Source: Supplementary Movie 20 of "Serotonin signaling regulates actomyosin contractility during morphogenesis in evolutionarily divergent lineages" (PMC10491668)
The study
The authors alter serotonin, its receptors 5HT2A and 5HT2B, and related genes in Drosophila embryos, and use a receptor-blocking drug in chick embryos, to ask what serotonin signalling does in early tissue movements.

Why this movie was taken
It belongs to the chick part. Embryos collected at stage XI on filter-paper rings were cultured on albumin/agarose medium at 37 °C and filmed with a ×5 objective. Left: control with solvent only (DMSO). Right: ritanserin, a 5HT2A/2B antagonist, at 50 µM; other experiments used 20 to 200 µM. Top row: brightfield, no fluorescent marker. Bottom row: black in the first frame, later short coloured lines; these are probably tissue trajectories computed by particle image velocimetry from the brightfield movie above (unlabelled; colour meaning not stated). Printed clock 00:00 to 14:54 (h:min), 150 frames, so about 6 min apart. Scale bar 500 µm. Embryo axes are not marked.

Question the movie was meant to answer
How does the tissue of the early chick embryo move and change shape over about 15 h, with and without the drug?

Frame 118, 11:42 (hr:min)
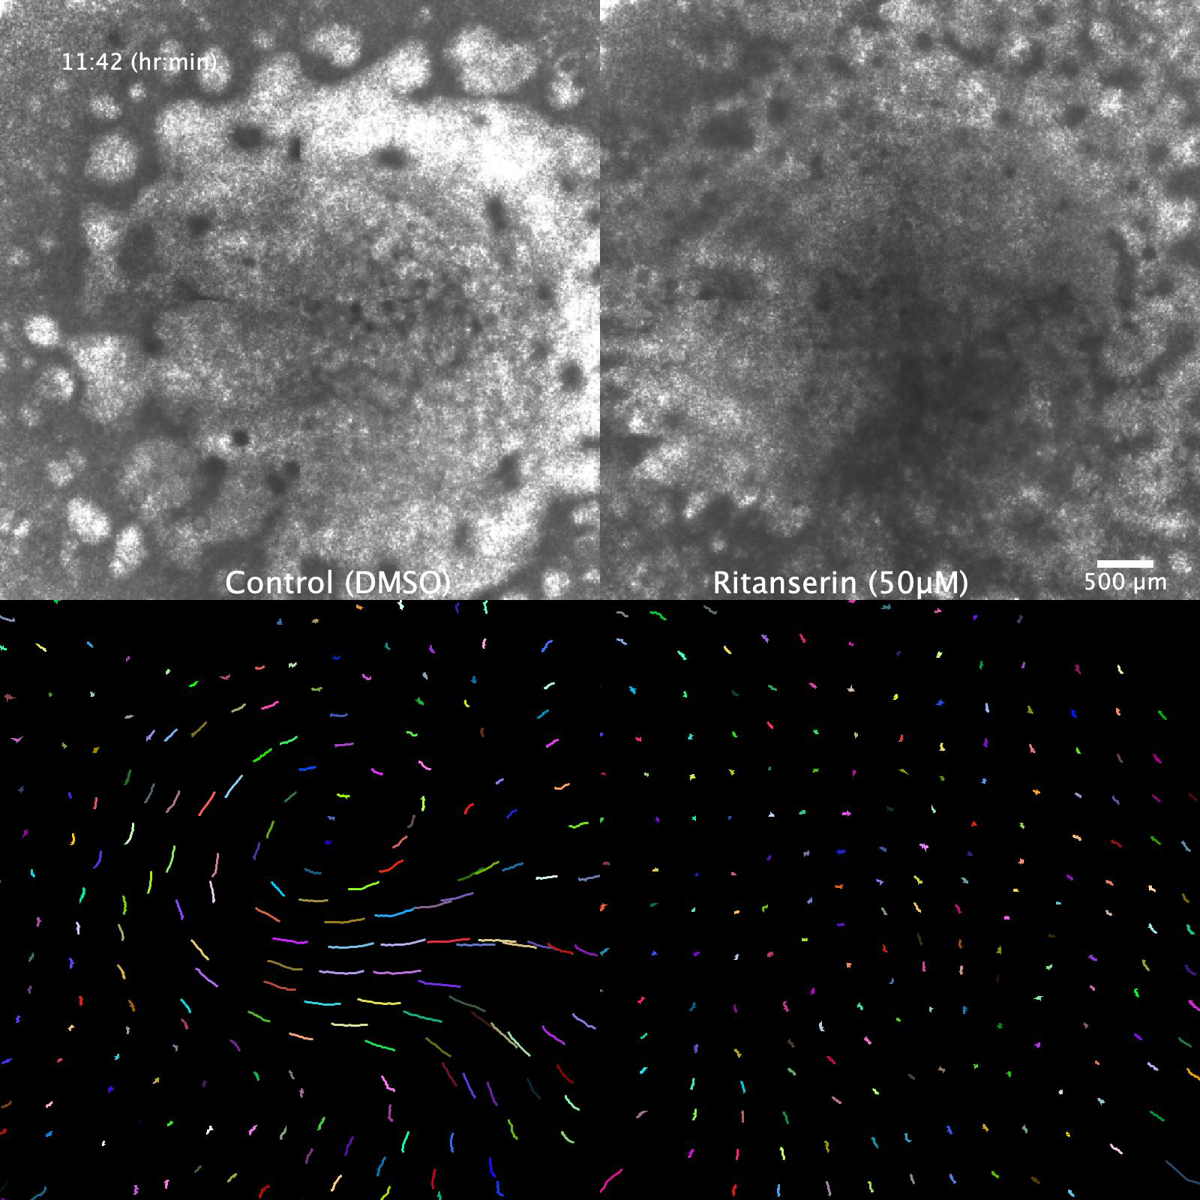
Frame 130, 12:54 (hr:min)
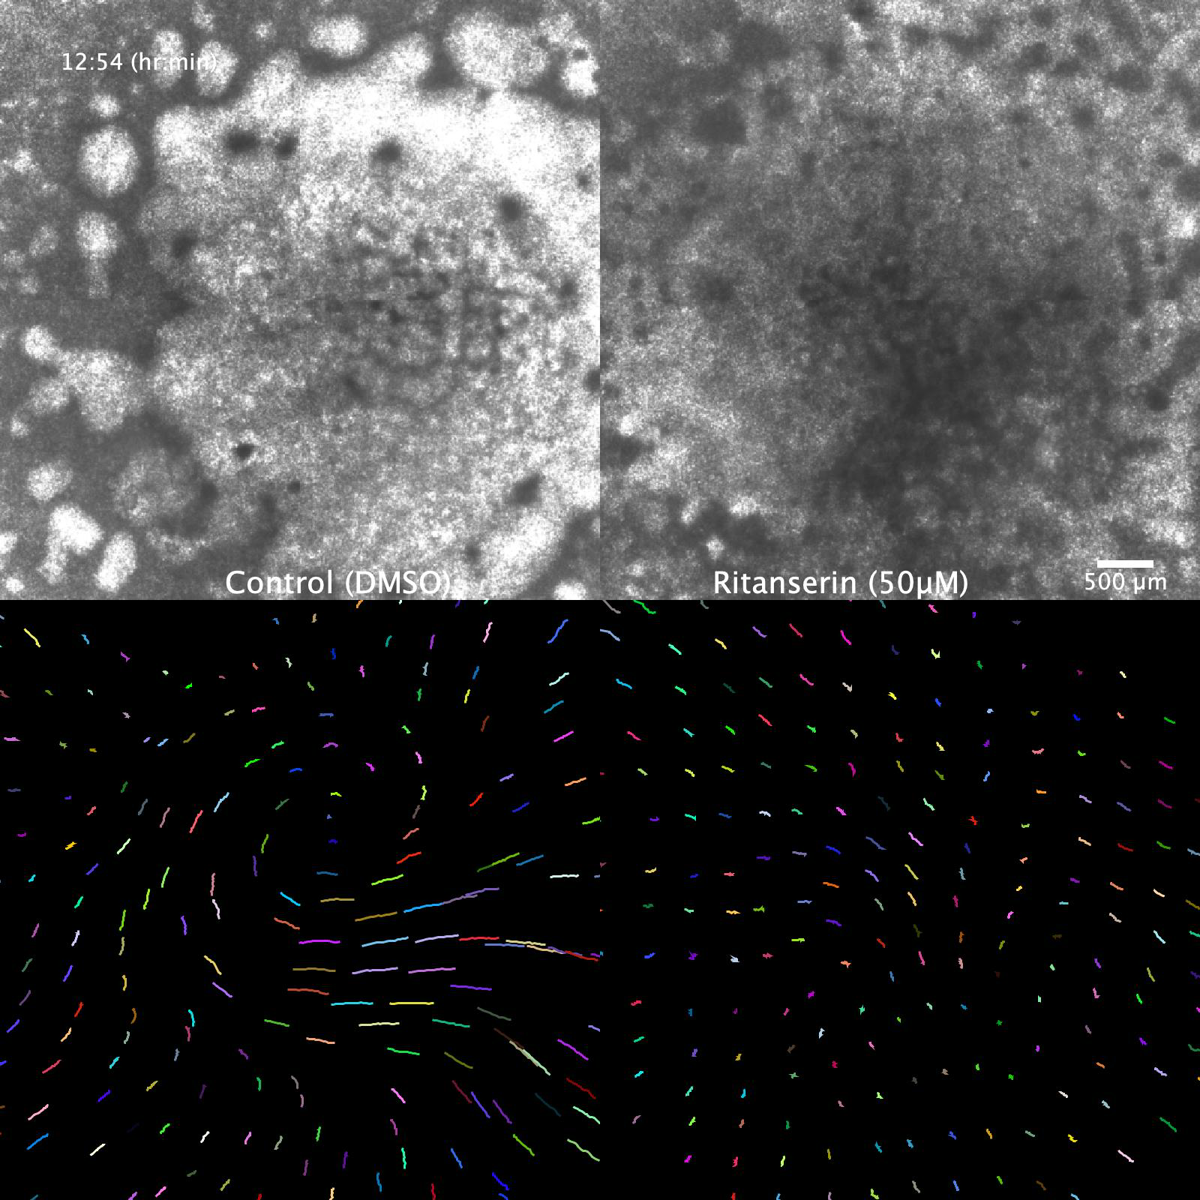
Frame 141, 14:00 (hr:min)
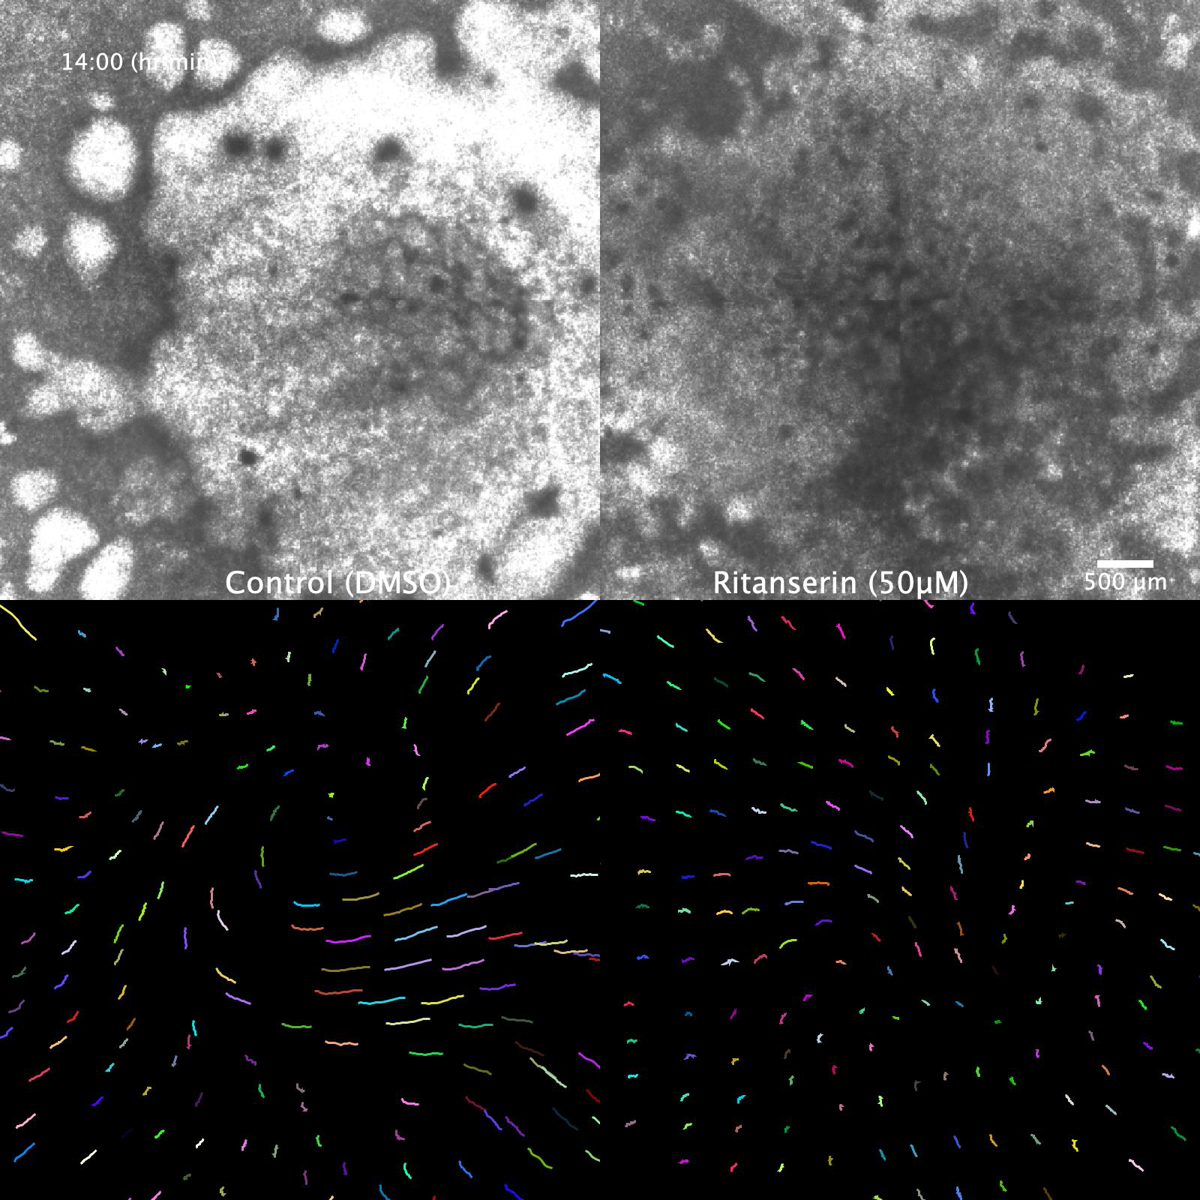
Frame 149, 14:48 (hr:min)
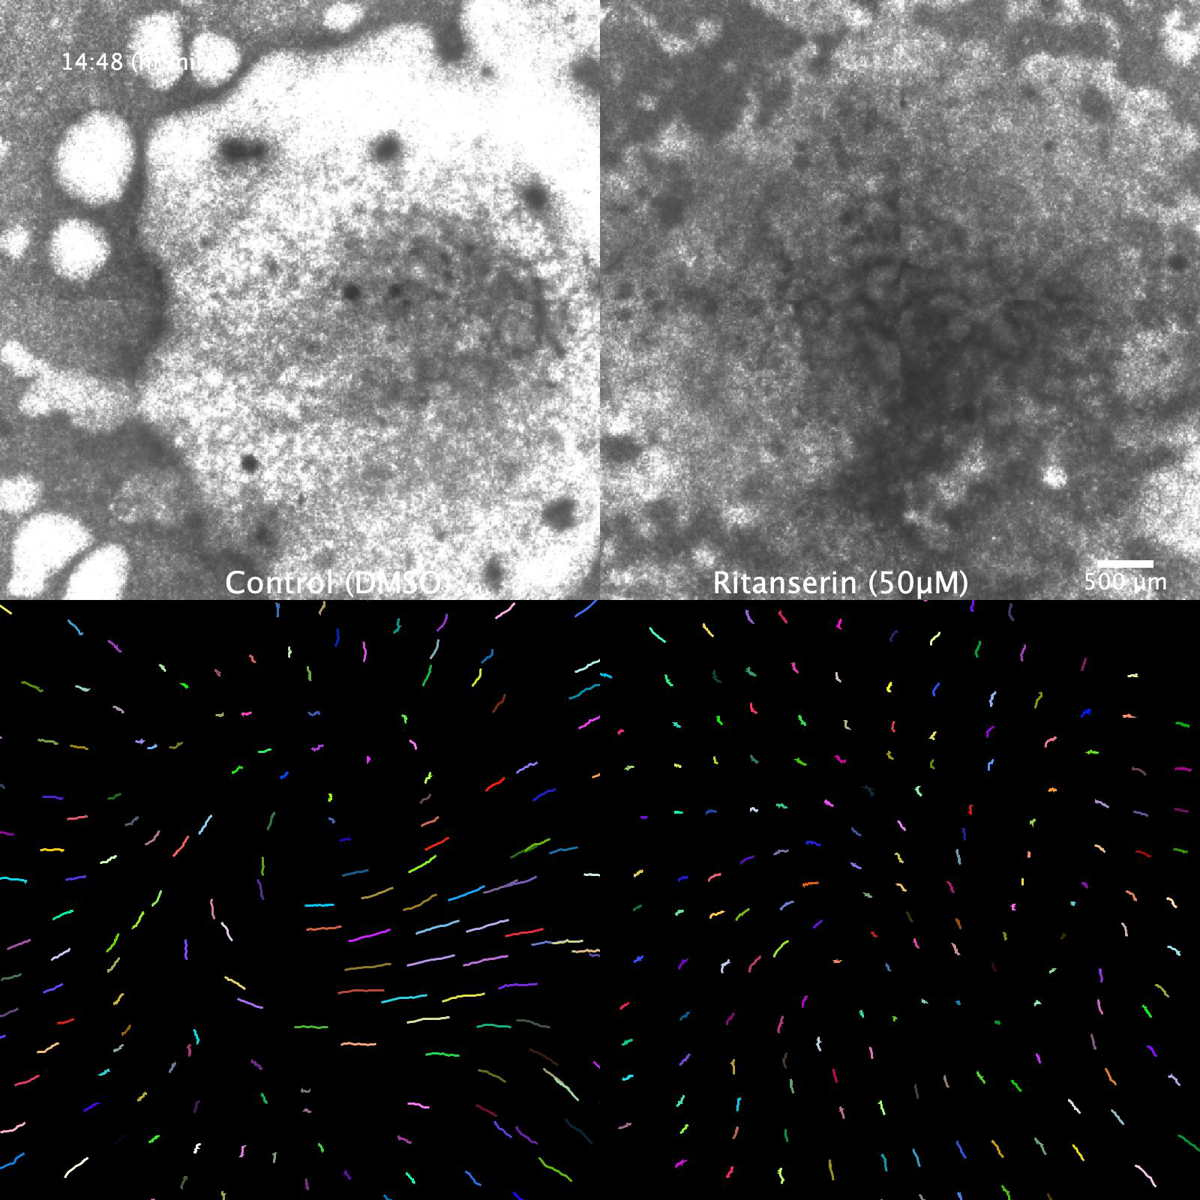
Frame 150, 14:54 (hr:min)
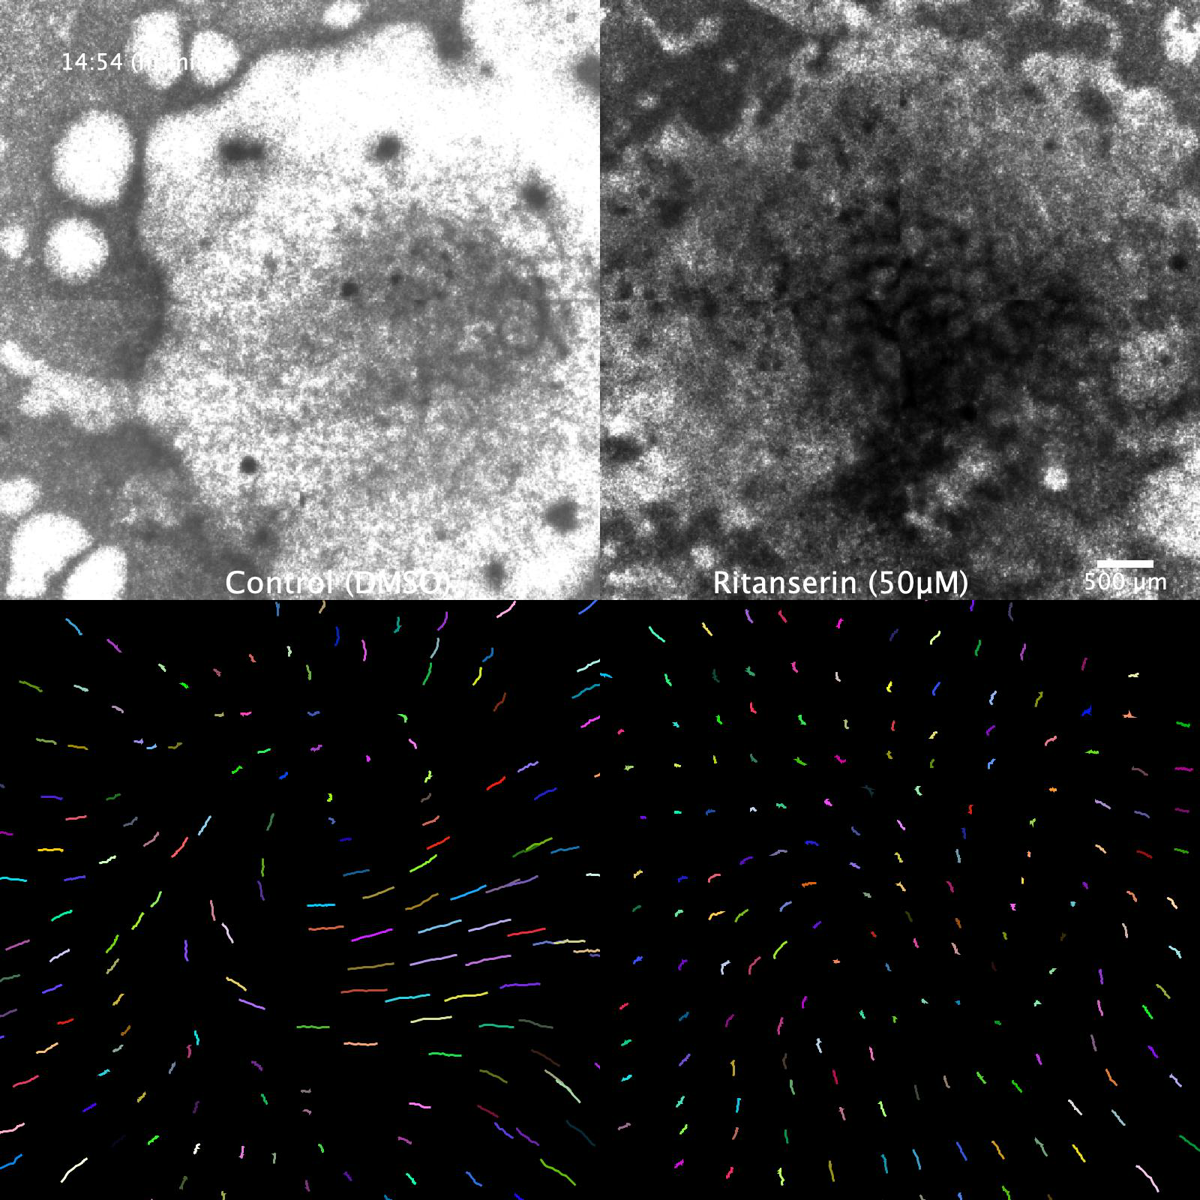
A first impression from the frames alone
Regular, almost rectangular lattice of dark cords around pale patches forms and then collapses. Seen: from about 11:42 scattered dark spots link into a mesh. By 12:42-13:36 its front has several roughly parallel cross-bars and longitudinal bars with similar spacing, a few hundred micrometres at most by eye. By 14:00-14:54 the pale cells of the mesh narrow and blur into a compact, rounded dark cap. A scattered hypoblast would be expected to look irregular, so the regularity and brief life are unusual. Inference: it could be compression wrinkling of a thin lower layer or basement membrane where the fast stream meets slower anterior tissue, which would set a preferred wavelength. It could also be lower-layer cells self-organising into cords. Compaction into a cap would follow from continued shortening along the stream. Caution: a tile seam crosses the same region, and bars parallel to seams may be exaggerated.

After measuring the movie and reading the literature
Moving dark mesh ahead of chick primitive streak
In one normal early chick embryo a loose mesh of dark lines, including a few cross-bars about a quarter of a millimetre apart, rides forward with the tissue at the front of the midline stream and is partly squeezed together, but it is not measurably more regular than random texture of the same kind.

As the primitive streak extends in the chick, tissue flows forward along the midline over a thin, patchy lower layer. In the DMSO embryo of Movie 20, dark spots at the front of this stream join between about frames 118 and 130 into a coarse mesh with pale patches, then blur into a dark cap. The mesh is real structure: it survives averaging of nine co-registered frames, and its lines run forward continuously in space-time plots at mostly 190-250 µm per hour. Tile seams stay at x=300 and y=300; the cross-bars drift within one tile. One longitudinal line on y=300 is seam-contaminated.

'Regular lattice' is not supported. In one row band five bars are 236-264 µm apart, but other rows are uneven, and neither patch spacing (CV 0.22 against 0.26±0.05) nor bar evenness (p=0.36) beats phase-randomised texture. The test is weak.

The collapse is mixed. Between frames 125 and 150 two front gaps shrink, 309 to 191 and 264 to 209 µm; a third widens to 255 before closing to 164; a rear gap grows. Velocities show shortening in frames 128-138 but almost none in 138-146. Brightening and saturation exaggerate the blurring.

Near-rectangular mesh occurs in 1 of 4 embryos, transverse bars in 3 of 4. The Movie 18 control has arched bars that close from 264 to 155 µm, without darkening. The 50 µM ritanserin embryo develops weaker bars late, which darken while their gap grows from 209 to 264 µm. None was seen by eye at 200 µM. Since 50 µM delays the streak by 4-7 h and 200 µM abolishes it, the bars might follow streak stage; with one embryo per dose that is only a suggestion.

I favour lower-layer cords or shallow folds carried by the flow and partly compacted at its front (inference, 0.5). Compression as the cause of formation came out against: shortening is near zero while the mesh sharpens (frames 108-128), and treated bars form without it. Gathering of cells into cords remains open. No available data tell which layer is seen.

The paper does not report the mesh; Fig. 6c only outlines streak and moving front in Movie 18. The nearest opened paper, on a mesoderm meshwork, describes smaller, fast-changing holes; a patchy hypoblast of merging islands is established. The finding is real and unreported here, but neither shown to be periodic nor explained.

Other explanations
1. Active or passive gathering of lower-layer cells into cords without compression: 0.25. For: isolated dark spots join into cords; bars form without shortening at 50 µM. Against: no cell resolution; some lines are inherited from earlier texture.
2. Compression wrinkling with a preferred wavelength, as the first reader proposed: 0.1. For: bars lie across the visible stream or midline in 3 of 3 embryos that have them, gaps about 190-270 µm. Against: no shortening at onset, none in the 50 µM embryo, no darkening with closure in Movie 18, no regularity above null; longitudinal cords would need compression across the stream, but dvy/dy is positive (+0.08 to 0.00 per h).
3. Mesoderm meshwork (PMC12578438): 0.08. Holes ringed by 10-20 cells, rapid reorganisation; here patches are 180-260 µm and last hours.
4. Folds of vitelline membrane, fluid or substrate: 0.04; they would have to ride at about 200 µm/h.
5. Seam or contrast artefact for the whole mesh: 0.03; one cord on y=300 and part of the final blurring are artefactual.

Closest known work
Nearest opened: PMC12578438 (passages). Same: a mesh in HH3-4 chick. Different: mesoderm beside the streak, holes ringed by 10-20 cells, fast reorganisation. PMC7511600 (passages): hypoblast begins as discontinuous islands that merge, and part of the matrix moves with cells; this makes an advected patchy lower layer expected; no bars in the passages read. PMC12137940 (passages): brightfield chick embryos and tissue deformation; the only wrinkling hit is manual wrinkling of the vitelline membrane. Not opened, openings only: PMC2868022, PMC1852305, PMC2000891. Left as new: transverse dark bars about 190-270 µm apart ahead of the streak, advected and in two controls closing. Older hypoblast/endophyll literature is mostly outside the open library, so not finding it is weak evidence.

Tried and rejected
Seam origin: rejected by drift of bars and presence inside one tile. Preferred wavelength: Fourier, nearest-neighbour and even-spacing tests gave no excess over surrogates; low power (17-26 patches, 5 bars) and no synthetic positive control, so weak order is not excluded. First velocity script failed, redone. First bar tracker jumped lines, redone. Control-only mesh: rejected, a weaker version appears at 50 µM. Compression as cause of formation: came out against.

